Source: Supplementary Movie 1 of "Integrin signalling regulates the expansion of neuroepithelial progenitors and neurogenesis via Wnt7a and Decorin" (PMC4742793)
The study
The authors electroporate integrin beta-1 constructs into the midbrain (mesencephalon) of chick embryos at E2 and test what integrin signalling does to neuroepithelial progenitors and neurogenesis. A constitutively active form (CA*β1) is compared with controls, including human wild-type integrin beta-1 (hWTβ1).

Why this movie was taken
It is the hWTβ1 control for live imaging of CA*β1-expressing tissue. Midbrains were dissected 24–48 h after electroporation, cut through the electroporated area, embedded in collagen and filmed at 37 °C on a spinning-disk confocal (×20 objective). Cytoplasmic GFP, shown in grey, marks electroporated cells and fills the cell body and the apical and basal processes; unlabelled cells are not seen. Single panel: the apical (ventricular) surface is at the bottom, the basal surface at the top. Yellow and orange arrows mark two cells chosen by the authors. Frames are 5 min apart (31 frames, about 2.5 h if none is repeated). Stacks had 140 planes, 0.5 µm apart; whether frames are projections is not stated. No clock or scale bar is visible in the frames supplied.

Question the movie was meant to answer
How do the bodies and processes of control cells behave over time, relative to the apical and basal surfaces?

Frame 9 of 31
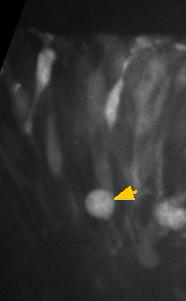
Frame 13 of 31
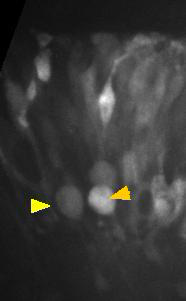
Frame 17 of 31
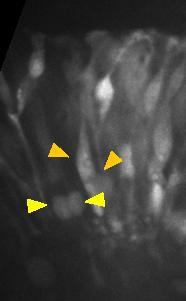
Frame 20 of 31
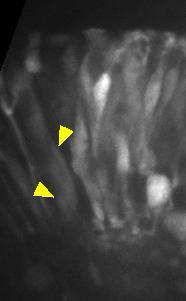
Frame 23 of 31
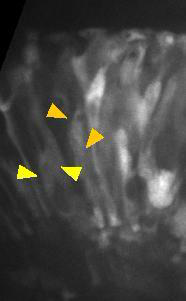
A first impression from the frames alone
A neighbour rounds one cell diameter above an occupied apical site, then slips apically as the site empties. Frames: a faint radial band above the round marked cell condenses into a sphere (12-14) while the marked cell is still whole. It then lies more apically beside the elongating bright progeny (15-18), shrinks and elongates without a visible division. Established: neuroepithelial cells usually round for mitosis at the ventricle, and apical crowding can affect nuclear migration. Inference: the cell may be waiting for apical space, with rounding starting on its own schedule before it reaches the surface. Overlap in depth could produce the same stacking. It was round before the first division, so it is unlikely to be a daughter, even though the authors' paired arrows seem to include it.

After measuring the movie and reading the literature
One cell rounds just short of the ventricle
In a control chick midbrain, one dim cell rounds up just above a dividing cell and sinks slightly; three of five cells in a sister movie (active integrin) also rounded up early, so waiting for space is possible but not shown.

What cannot be tested here comes first: there are no z-planes, nuclear marker or view of unlabelled cells, and no manipulation of space. Whether a cell waits for room at the ventricle is therefore untested.

A neuroepithelial progenitor brings its body to the ventricle, rounds, divides, and its daughters move back. The first reader saw a dim control cell round up above a bright round progenitor and slip apically as that one divided.

The event is real, as one case. An elongated dim band becomes near-circular between frames 12 and 14 while the bright cell is still whole. By frame 14 it is about as large as neighbouring round cells and about 1.8 diameters from the end-foot line. It sinks about 4 px per frame, without a jump when the bright progeny leave.

Two parts need correction. The cell probably divides: two lobes in frame 18 are followed by two narrow bodies, though one may be a bright daughter. A shared apical site is not shown: the bodies overlap in projection, suggesting different depths, and endfeet end at two points.

Does rounding ahead of arrival need an occupied site? In Movie 2, 3 of 5 cells followed were near-round about four diameters above the ventricle and then fell to it; for two, no labelled cell was at the landing place. This argues that an occupied site is not required. The counts against are clear: the other 2 of 5 rounded only on arrival, and in the control movie none of three other cells clearly rounded early (two did not; the third is obscured by an arrow). Movie 2 cells also carry active integrin. Early rounding is thus seen in some cells, not established as usual in control tissue.

The dim cell's round phase (20-25 min) resembles that of the yellow-marked neighbour, giving no sign of delay. Its slow descent and its stop short of the surface favour a queue, but only as a hint.

The paper describes the movie as normal migration. Fig. 3d shows the event and encircles both cells without comment. Fig. 2 places such a cell in the apical zone and shows some basal mitoses in hWTβ1 at E4; Supplementary Fig. 5 does not show it. Rounding during apical movement, density effects on it, and live sub-apical divisions are in print in other animals. I judge ordinary rounding late in the approach, seen in overlap, most likely (about 55%), with queueing at about 20%. Depth-resolved filming with all nuclei labelled would decide.

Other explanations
(a) Queueing for apical space (about 20%): the cell rounds on schedule and is held by the mitosis below. For: tangential stacking in frames 13-14; slow descent; about 1.5 then about 4 px per frame after frame 14 (one interval only); in the control no other cell clearly rounded early. Against: no jump on release; round phase not prolonged; a possible separate endfoot; one Movie 2 cell came down beside a daughter pair without an obvious stop. (b) A sub-apical division unrelated to crowding (about 15%). For: hWTβ1 at E4 has some basal PH3+ cells (Fig. 2d). Against: its centre is under two diameters from the surface, inside the authors' apical zone. (c) A non-mitotic body or a daughter of the bright cell (about 10%). Against: it is separate before the furrow and about as large as mitotic neighbours; but no nuclear marker.

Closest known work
Nearest opened: PMC7342018 (Kirkland 2020, passages). Cell density changes where mitotic nuclei sit in Drosophila wing disc; its introduction says Drosophila and Nematostella move nuclei coincident with mitotic rounding, whereas in mammalian cortex and zebrafish neuroepithelia apical movement precedes rounding. Same: rounding during apical movement. Left as new: at most one control chick cell (and 3 of 5 CA*β1 cells) rounding before arrival.
PMC11659106 (opened): mouse apical nucleokinesis slows and pauses with higher nuclear density; G2 nuclei, not round cells. PMC4309187 (review, opened): limited subapical space. PMC5356445 (opened): live zebrafish sub-apical divisions, some keeping apical attachment. PMC10570144 (opened): apical constriction in chick and mouse mitoses. PMC2791877 (opened): directed apical movement before mitosis in zebrafish retina. The Spear and Erickson 2012 review (PMC3357188) could not be opened, and their two-step paper, cited in PMC7342018, was not found; it concerns apical movement in INM and may already describe this in chick, which is from memory only.

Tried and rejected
My earlier statement that the bright cell was already oval (1.58) before arrival is withdrawn: the arrow touches that segment. 'Early rounding is common' is narrowed to 3 of 5 CA*β1 cells. Intensity-band and half-maximum segmentation of the dim cell failed (halo and merging), so arc fits and edges were used; these fail in frames 15-16. Segments merged with arrows or neighbours were not used. A dark unlabelled void above a dim round cell (right side, frames 1-8) was not counted as a second stack, because a void cannot be identified as a mitosis. Fluorescence summation to prove division was not attempted, given overlap and rising background.

